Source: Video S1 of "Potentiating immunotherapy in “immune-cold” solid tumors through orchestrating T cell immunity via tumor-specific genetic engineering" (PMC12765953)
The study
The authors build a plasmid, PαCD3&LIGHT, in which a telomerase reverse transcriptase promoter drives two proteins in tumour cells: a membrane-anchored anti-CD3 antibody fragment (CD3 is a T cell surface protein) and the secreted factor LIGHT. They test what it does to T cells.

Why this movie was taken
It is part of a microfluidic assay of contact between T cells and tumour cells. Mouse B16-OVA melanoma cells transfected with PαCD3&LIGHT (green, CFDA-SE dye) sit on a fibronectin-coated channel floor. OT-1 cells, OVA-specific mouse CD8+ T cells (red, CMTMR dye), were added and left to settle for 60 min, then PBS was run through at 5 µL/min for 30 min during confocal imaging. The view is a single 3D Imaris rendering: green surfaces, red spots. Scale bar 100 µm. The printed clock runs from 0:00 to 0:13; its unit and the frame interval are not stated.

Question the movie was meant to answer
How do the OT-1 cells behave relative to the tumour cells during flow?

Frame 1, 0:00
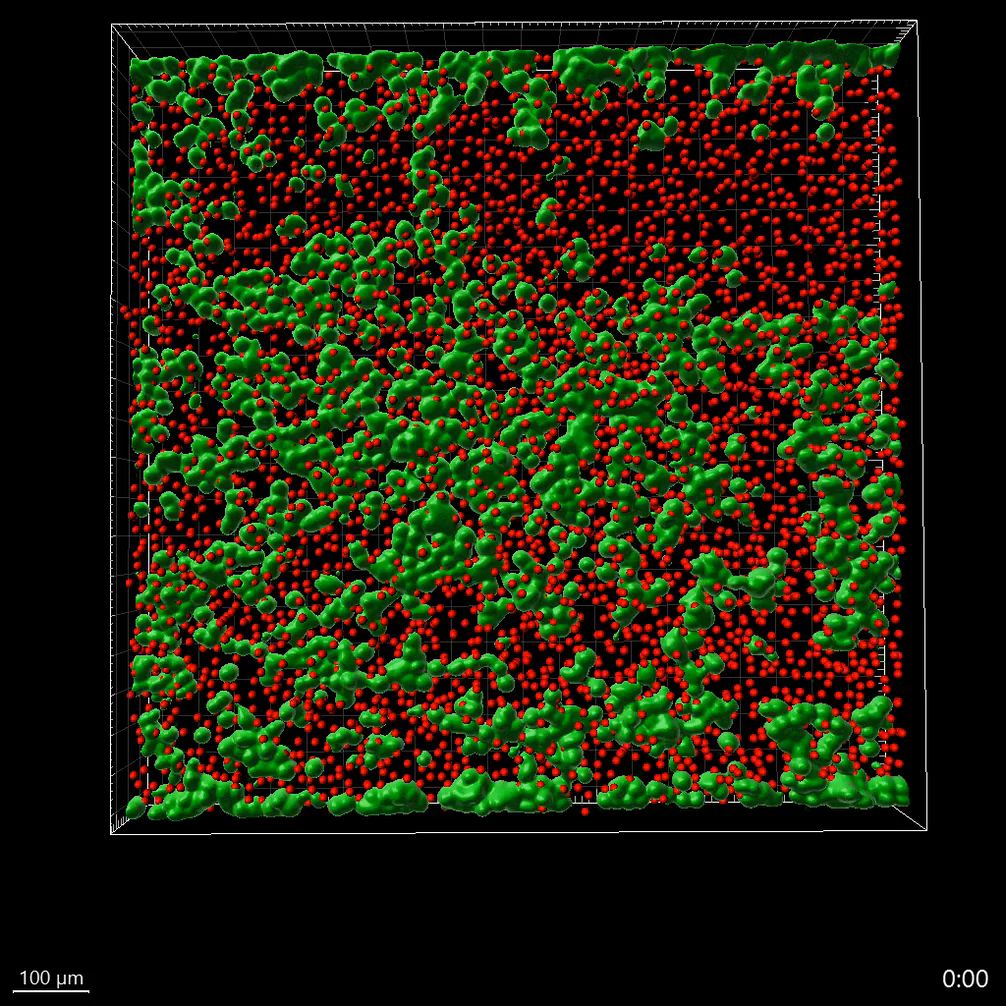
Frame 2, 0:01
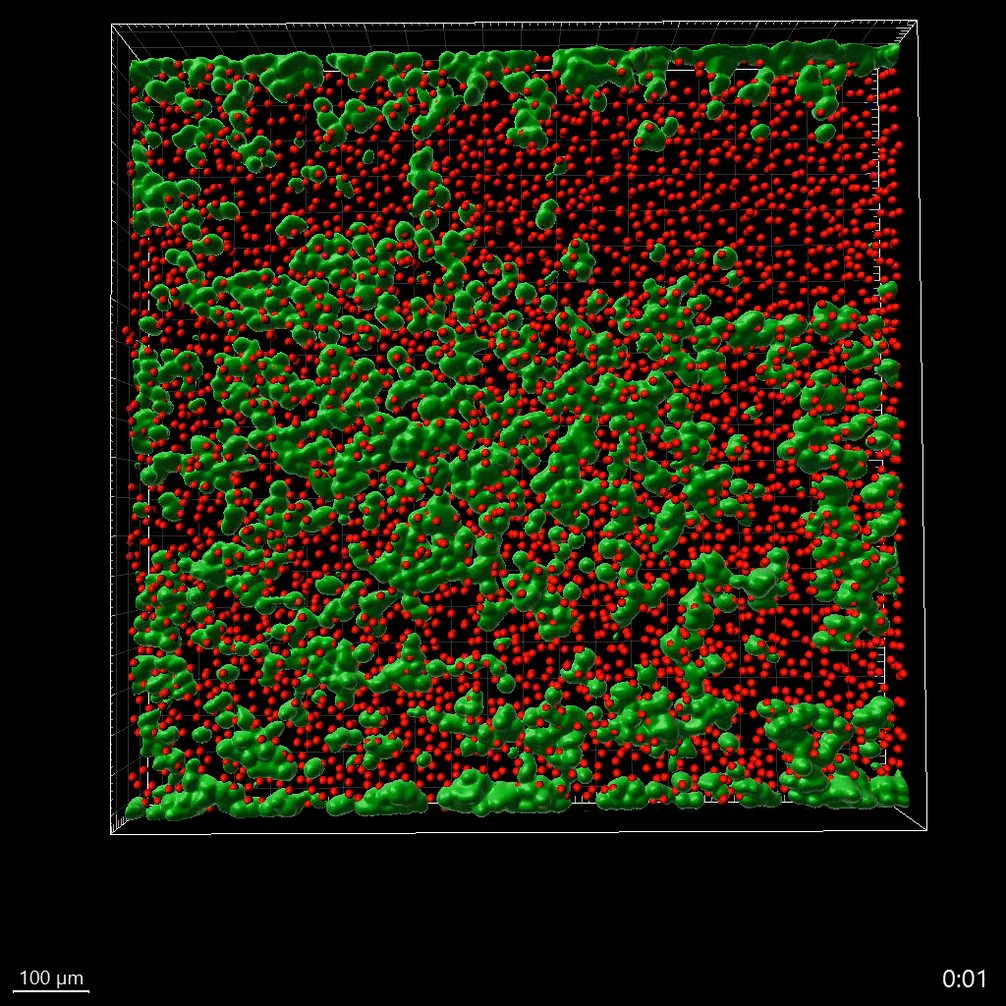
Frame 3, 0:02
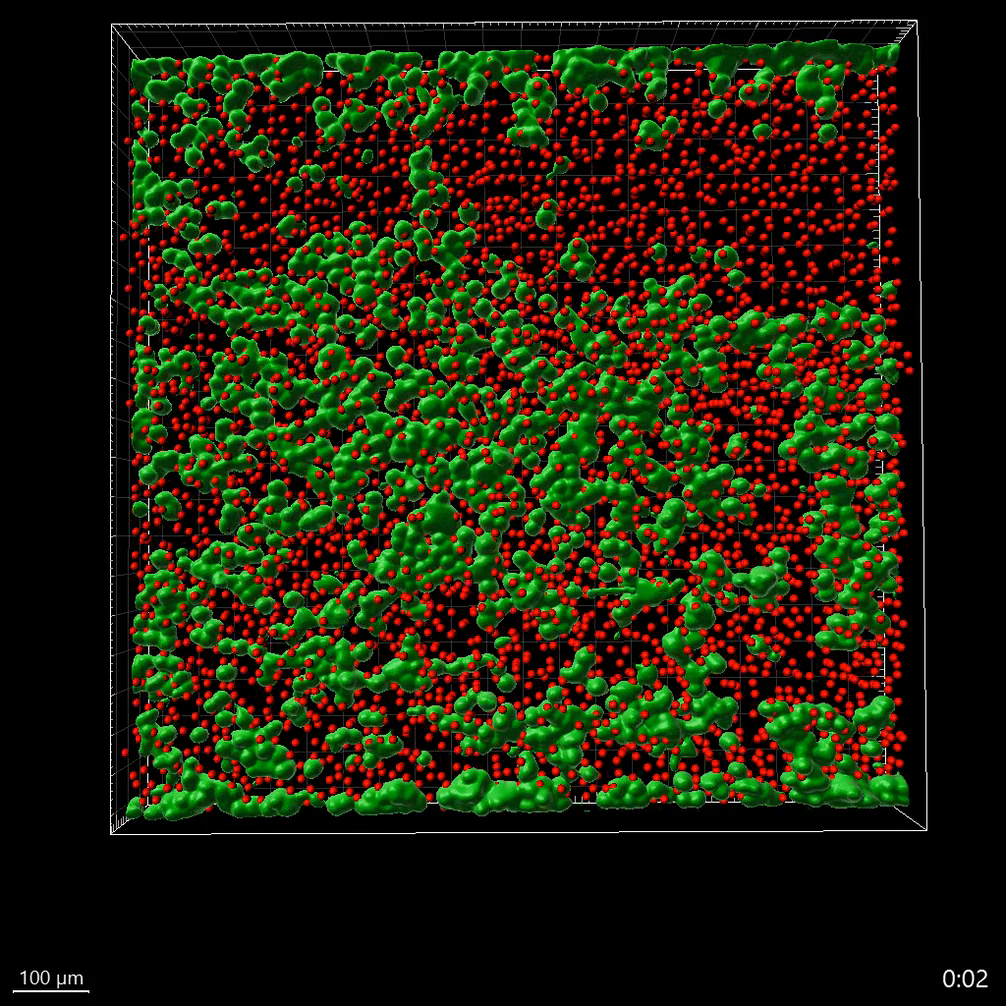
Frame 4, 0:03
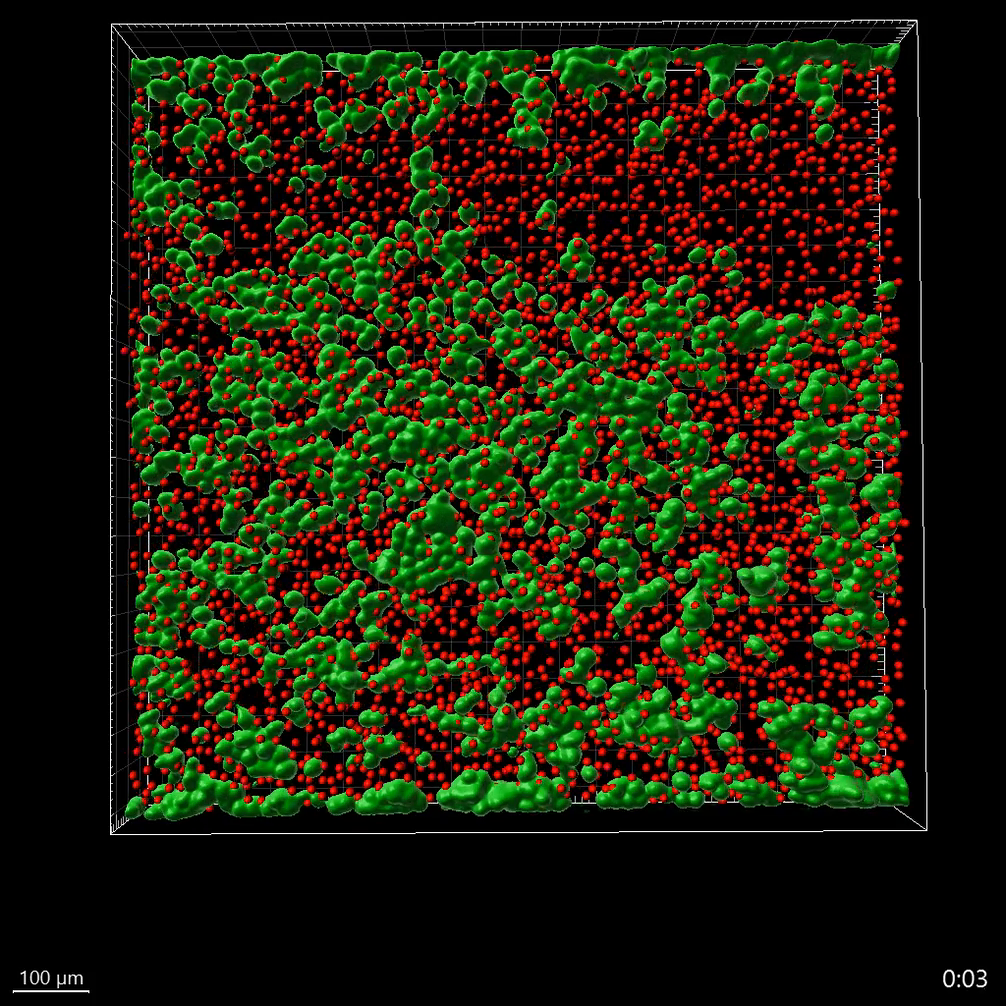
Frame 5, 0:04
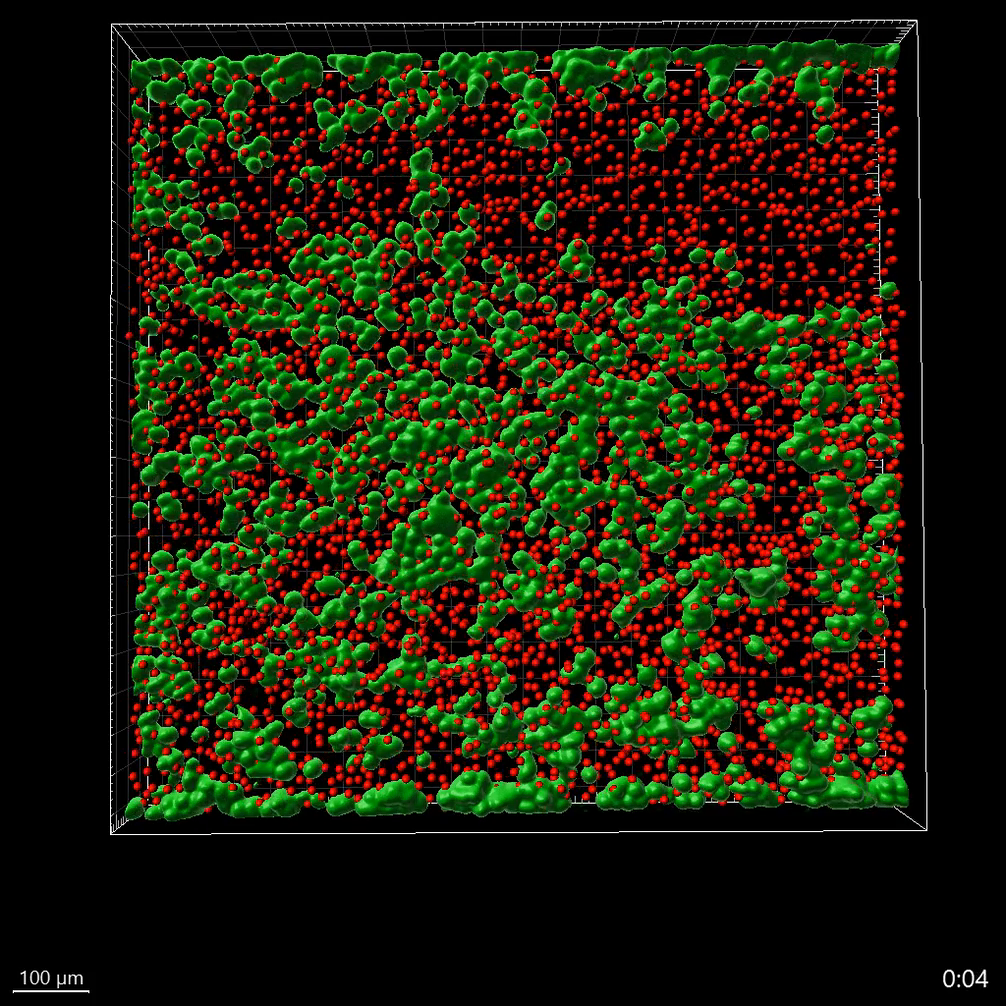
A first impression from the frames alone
Retention is field-wide, and bare-floor OT-1 cells hold as well as tumour-associated ones. Seen: the share of OT-1 cells keeping their place is the same over melanoma and on the floor at every step, and the visible total falls only about 5%. In the companion movie, as recorded in the notes, floor cells also fared worse: about 20% held per early step and about a third of all cells were lost. Known: membrane-anchored anti-CD3 acts at contact, whereas secreted LIGHT can diffuse. Inference: if this is the plasmid condition, the difference between movies may be partly a bystander effect. LIGHT acting through HVEM, or integrins activated by earlier tumour contact, could make all nearby T cells stickier. Unequal drag, PBS composition or fibronectin coating between channels would look the same.

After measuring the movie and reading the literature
T cells hold equally on tumour and floor
In one flow movie, T cells stay put no more often over engineered tumour cells than on nearby bare floor; in the one untreated movie cells everywhere are more mobile, and those over tumour hold slightly worse than floor cells, so neither a bystander drug effect, a contact effect nor a mere channel difference can be ruled out.

First, what could not be tested: there is one channel per condition, no single-plasmid arm, no verified flow and no raw stack. The cause is therefore open.

The paper says melanoma cells carrying membrane anti-CD3 hold T cells against flow. If contact were decisive, T cells over tumour should keep place better than those on bare fibronectin in the same field. In this movie they do not: 0.57 vs 0.58 per early step (4,536 and 2,721 spot-steps), 0.80 vs 0.78 late, and no separation in 13 of 13 starting frames followed to the end. Relocating 10% of floor cells in silico visibly lowers the floor score. One shift-aligned interval (8->14) favoured tumour but vanished with affine alignment. Counts fell 1% over tumour and 7% elsewhere, a hint the other way. The stable total also hides turnover: about 0.3 of starting positions remain occupied above chance.

The untransfected companion (identity from legends) is more mobile everywhere at first: 0.20 on floor, 0.17 over tumour. Single steps become as still as in the plasmid movie, but cumulative holding stays lower (floor 7->14, 0.45 vs 0.64), and there cells over tumour hold worse than floor cells (6->14, 0.25 vs 0.41). So the companion does not simply repeat the equality. That contrast is what a tumour-localised effect added to a field-wide one could produce, though the direct between-movie comparison only touches significance at one of seven lags.

The companion's 43% loss of spots falls wholly on smaller renderings, while large ones rise from 695 to 769. Those may be moving cells cut short by scanning, or a spot-setting effect. Spot models differ between movies, and computed shear is very weak (Methods; inference). I put channel or recording differences at 55%, a field-wide plasmid effect at 20% (LIGHT 5%), a tumour-localised component at 20%, and pure rendering at 5%. CD3-triggered integrins are a simpler biological route than LIGHT, which alone did little to CD69 (Fig S6J) or contact labelling.

The paper compares neither floor with tumour nor cells by distance. Projected proximity is about the tumour area share in both movies, but this 2D value cannot overturn a 3D one.

Worth keeping as a missing control, not as evidence for LIGHT.

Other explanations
1) Field-wide plasmid effect (about 20%; LIGHT itself about 5%). T cells triggered by anti-CD3 in the 60 min settling, or by LIGHT, stick better everywhere. For: early floor difference in the predicted direction; CD3 triggering activates integrins and VLA-4 binds fibronectin (review). Against: no gradient with distance in main (10-25 vs >25 um, 0.58 vs 0.57), though mixing could flatten one; LIGHT alone raised CD69 little (Fig S6J) and left LPETG transfer almost unchanged; neither tests floor adhesion.
2) Tumour-localised anti-CD3 holding added to a field-wide difference, a version of the paper's reading (about 20%, raised after the recheck). For: over minus floor is -0.16 [-0.26,-0.06] in mmc3 but -0.00 [-0.08,0.08] in main for 6->14; main minus mmc3 at lag 7 is [0.00,0.22]. Anti-CD3 could bring tumour-top cells up to floor level. Against: the difference-in-differences interval includes zero at lags 1-6 and only touches it at lag 7; no selective excess over floor within main; 2D projection and variable spot size could cause it.
3) Pure rendering or detection artefact (about 5%). For: different spot models and loss confined to smaller spots. Against: positive control; high late single-step scores in mmc3.

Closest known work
PMC12765953 (opened): same movies, read as tumour contact; new here is the floor comparison. PMC8290198 (opened, passages): nearest for mechanism; review that TCR/CD3 triggering activates integrins and that VLA-4 binds VCAM-1 and fibronectin; no tumour-anchored anti-CD3, flow channel or bystander comparison. PMC10776856 (opened, passages): high-affinity LFA-1 nanoclusters on CD8+ T cells rise with anti-CD3 dose on ICAM-1; no fibronectin or bystanders in passages read. PMC5502409 (not opened, abstract opening): membrane-tethered anti-CD3 scFv on artificial APCs triggers T cells; retention not described there. LIGHT/HVEM adhesion searches showed no paper on LIGHT making T cells adhere to matrix; titles and openings only. What is left as new: in one plasmid channel, floor and tumour T cells hold equally.

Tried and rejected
My own first conclusion, that location-independence is a property of both channels and that the gap is only early, was too wide: longer intervals in mmc3 favour floor over tumour, and main holds better to frame 14. Local-green classification suggested tumour loss in mmc3 but large spots hide green. A temporal mask made tumour retention poor in both movies because persistent spots punched holes in it. Both replaced by a check. Shift-only alignment over long intervals gave unstable differences in main; affine alignment preferred. Displacement correlograms showed no clear advected population; a slight rightward excess in early mmc3 was too weak to use. No repeated frames in main.

